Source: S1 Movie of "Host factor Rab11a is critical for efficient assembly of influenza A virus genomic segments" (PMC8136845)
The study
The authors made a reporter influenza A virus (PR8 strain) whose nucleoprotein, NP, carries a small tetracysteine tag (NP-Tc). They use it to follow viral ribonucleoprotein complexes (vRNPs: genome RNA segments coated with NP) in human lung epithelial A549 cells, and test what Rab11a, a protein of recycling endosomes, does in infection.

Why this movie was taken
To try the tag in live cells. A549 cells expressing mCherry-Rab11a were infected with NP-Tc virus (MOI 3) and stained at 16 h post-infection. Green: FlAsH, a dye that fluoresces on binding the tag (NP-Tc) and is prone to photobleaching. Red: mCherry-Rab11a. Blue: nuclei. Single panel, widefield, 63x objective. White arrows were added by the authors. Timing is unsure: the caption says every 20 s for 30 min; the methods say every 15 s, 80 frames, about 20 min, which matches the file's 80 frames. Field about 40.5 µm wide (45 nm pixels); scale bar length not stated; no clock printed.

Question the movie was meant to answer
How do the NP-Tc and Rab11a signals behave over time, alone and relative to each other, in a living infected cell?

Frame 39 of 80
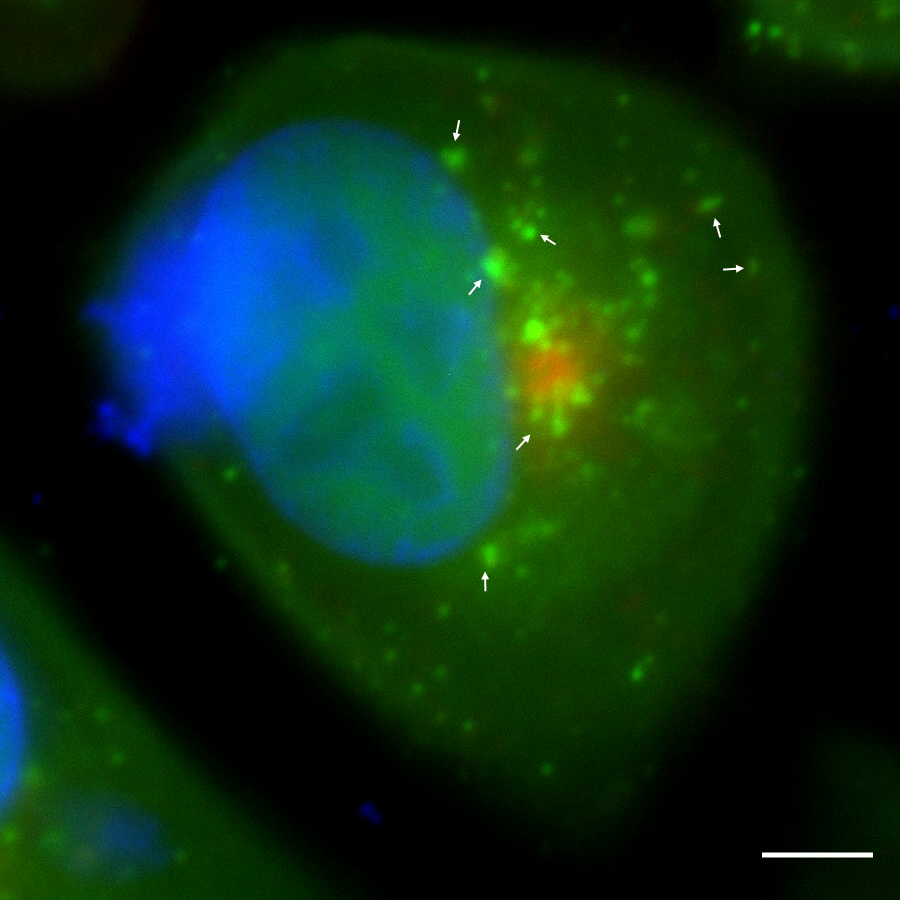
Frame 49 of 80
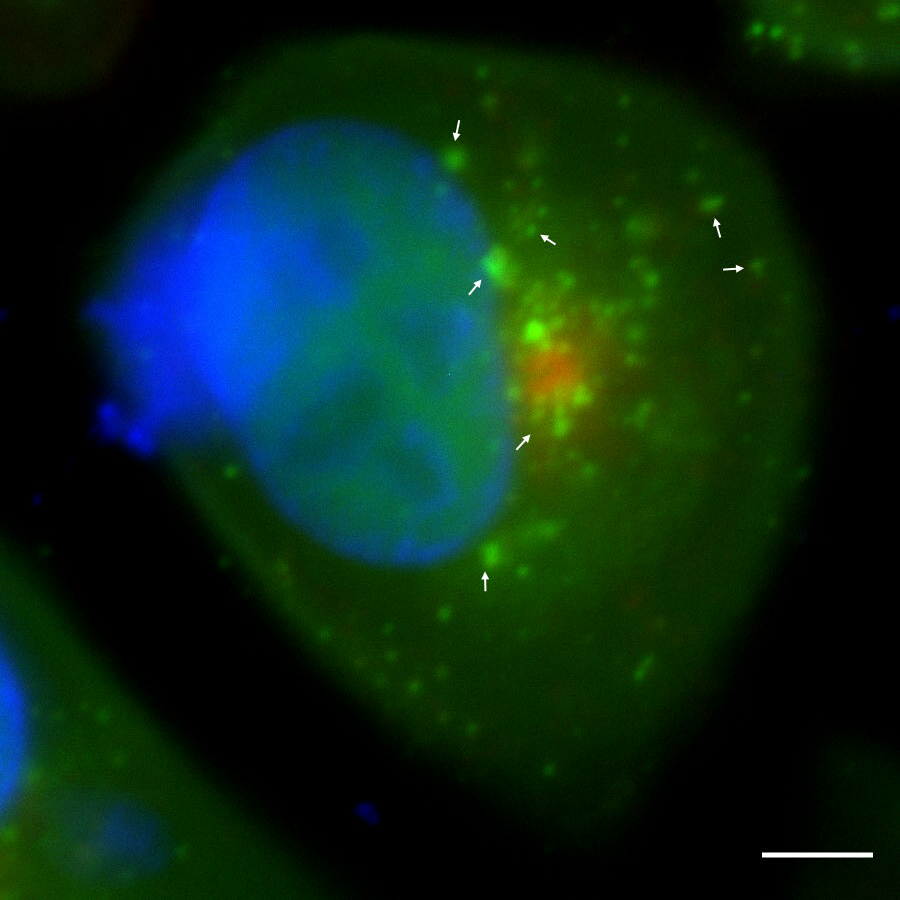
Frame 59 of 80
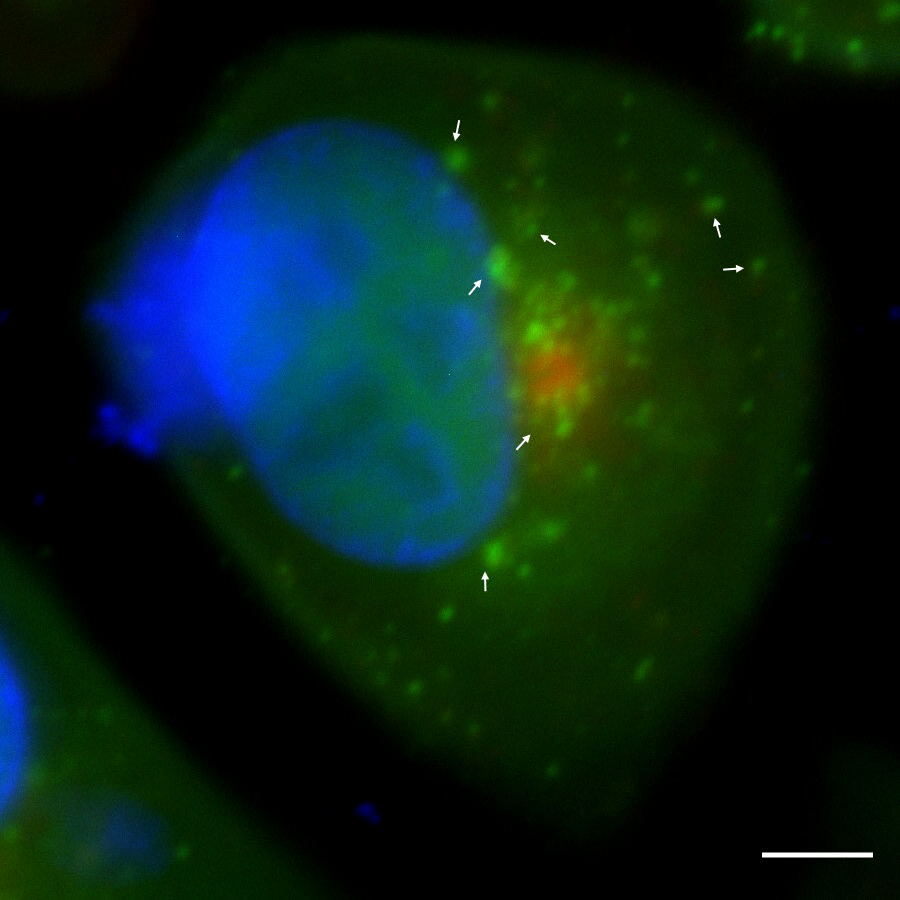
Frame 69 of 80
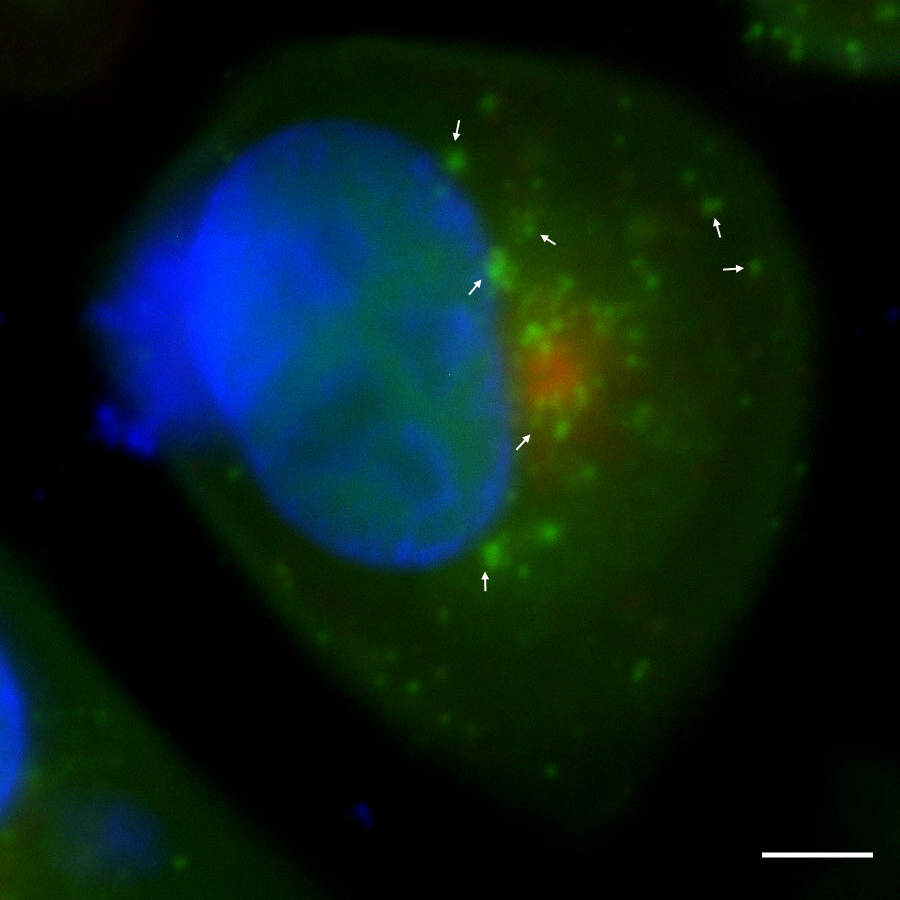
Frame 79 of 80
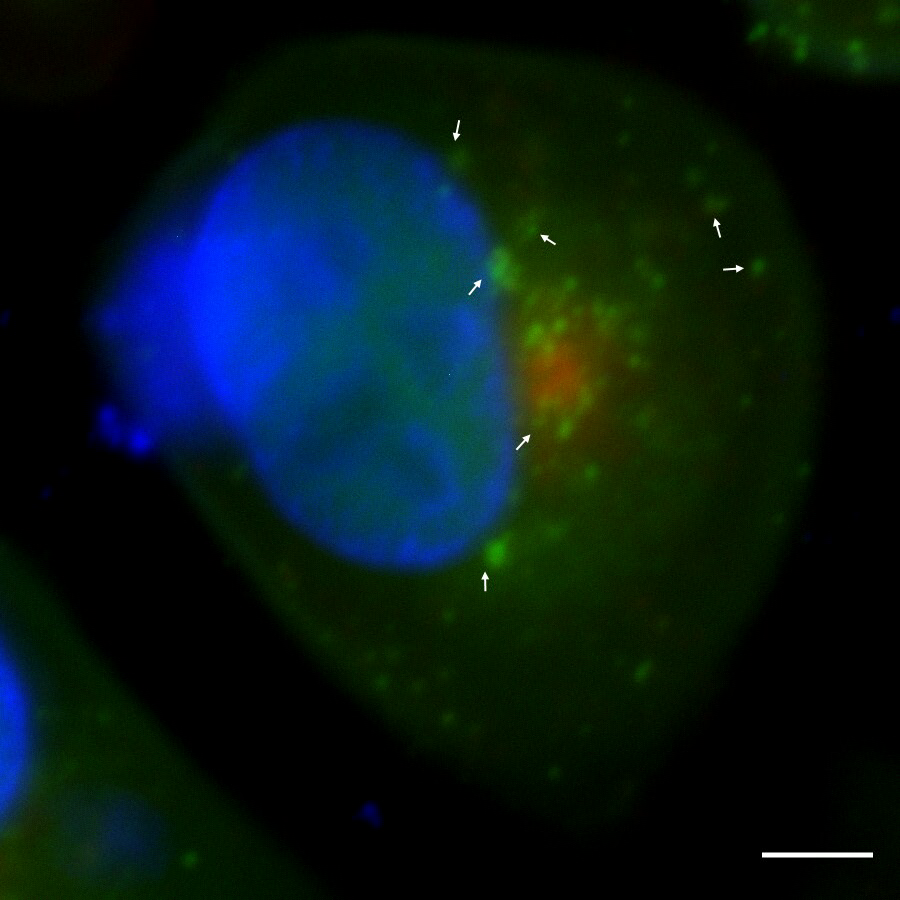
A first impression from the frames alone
NP clusters become compact and bright, then lose signal abruptly without a visible successor. Three clusters follow a similar order. The group above the envelope focus is dominated by one bright spot by frame 41 and is only weak specks by frame 43 (my notes place the drop at 41-42). The hub's upper cluster peaks near frame 53 and then declines. The cluster below the nucleus rounds up and is gone between frames 77 and 79. Neighbouring foci persist, so uniform bleaching does not explain it. A repeated brighten-then-vanish order could reflect condensates that coalesce and dissolve, vesicles that release their contents, or light-induced rupture of dye-loaded compartments. Which one is inference.

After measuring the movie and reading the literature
Two glowing flu-protein spots vanish within one frame
In one flu-infected cell, two glowing clusters of tagged viral protein that had been growing brighter each lost about two thirds of their light between two consecutive frames, with neighbours still in place and no replacement spot seen in the imaged plane; why this happened is untested.

First, what could not be tested: this is one widefield plane of one cell, without Z-stacks, light-dose series, membrane marker or second label, and the paper has no other movie. The cause of the losses is therefore untested.

What is seen is narrow. Of the three clusters named by the first reader, two lose about 66% of their core signal in a single step. The spot above the envelope focus rises from 79 to 131 counts over frames 35-41 and is 44 at frame 42. The cluster beside the focus below the nucleus grows slowly to 51-63 and falls to 19 between frames 78 and 79, with only two frames left to judge permanence. The third, the upper hub cluster, was display-clipped, lost part of its signal and faded. A further step occurs at the lower right of the hub at 55->56, but other hub foci and distant rings fall with it.

In a bleach-scaled scan, 6 of 221 lasting losses exceed the largest of 266 gains; smaller steps balance. Unscaled, only the first event is an outlier. There is no global jump or drift. Distant puncta keep their contrast at 41->42; at 78->79 one of two control regions weakens slightly.

The proposed common order fails: brightening accelerates before one of three steps, and many foci brighten in any short window while few halve.

No comparable successor appears in the cell, and no halo can be assigned to either clean loss. Fast-diffusing protein would be invisible after 15 s, so release is not excluded; neither is a jump of several micrometres in depth, and small shifts before the losses suit that.

I put loss in place at about 50% and departure from the plane at about 40%. Light could contribute: FlAsH illumination inactivates tagged proteins, and packed FlAsH brightens when protein is released. Neither was tested here. Against dye-only compartments, fixed mock and untagged-virus cells show no FlAsH puncta.

The nearest paper shows influenza inclusions dissolving over minutes after imposed shocks. What is left as new is two abrupt, unprovoked losses in one cell. The source paper reports accumulation, merging, splitting and bleaching; its stills of this movie end near frame 36, before the events. This is a real but unexplained observation of modest interest.

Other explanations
1. The object leaves the focal plane or is carried off rapidly: about 40%. For: one widefield plane, 15 s gaps, motor speeds near 1 um/s (established), small shifts before loss. Against: no comparable new spot in the field, no defocus ring for A within about 55 px. A move of several um in depth would escape both tests.
2. Spontaneous dissolution of a liquid inclusion (within the 20% above). For: inclusions dissolve within 2 min of hypotonic shock, asynchronously in hexanediol (PMC6456594). Against: those are imposed and slower; untreated inclusions are called stable. Slow particles (D near 0.1 um2/s) should leave a ring gain of 2-3 counts; A shows none (about 3 sd; estimate is inference).
3. Photobleaching: <2%; cytoplasm falls 1-2% per step, A and C 66%.
4. Global focus, drift, splice, compression: about 3% for A, about 8% for C (one control region also fell); larger share for the 55->58 hub drops.
5. Splitting into specks: about 3%; the specks beside A predate frame 42 and do not gain its light.

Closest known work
Nearest: PMC6456594 (opened): influenza inclusions are liquid-like and dissolve within about 2 min of hypotonic shock or asynchronously in hexanediol. Same: NP foci lost individually. Differs: imposed, slower, GFP labels. Left as new: 2 unprovoked (or only light-exposed) single-step losses.
PMC6353972 (opened): FlAsH-NCp7 in HIV particles self-quenches and brightens on release; over hours, no one-step loss.
PMC3546964 (opened): illuminated FlAsH inactivates tagged PSD-95; deliberate strong light, no virus.
PMC10459729 (opened): blue light ruptures acridine-orange-loaded lysosomes; different dye.
PMC6946661 and PMC10607852 (passages): merging and splitting; no sudden loss in passages read.
PMC3037950 (opened): FlAsH background. PMC7793540 and PMC4792379: searched words gave nothing useful. PMC2375287: abstract opening only. PMC10695400 and PMC10154025: seen in search, not opened.

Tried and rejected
Shared rise-before-loss rule: rejected; accelerating rise in 1 of 3 steps. In two ten-frame windows 19 of 115 and 20 of 107 foci rose >10% while 1 and 2 fell below half; risers were not followed to the end. Upper hub cluster as full loss: rejected. General process: rejected, small losses and gains balance. C as an outlier in unscaled data: rejected. Scans of the early frames are dominated by moving puncta; there gains reach 23.9, and the a check scan could not test 78->79. Gaussian fits for C were unstable. Red loss as Rab11a release: unresolved; the regression was too weak. C's outer rise as halo: rejected. The focus table in a check crashed and was redone in a check.

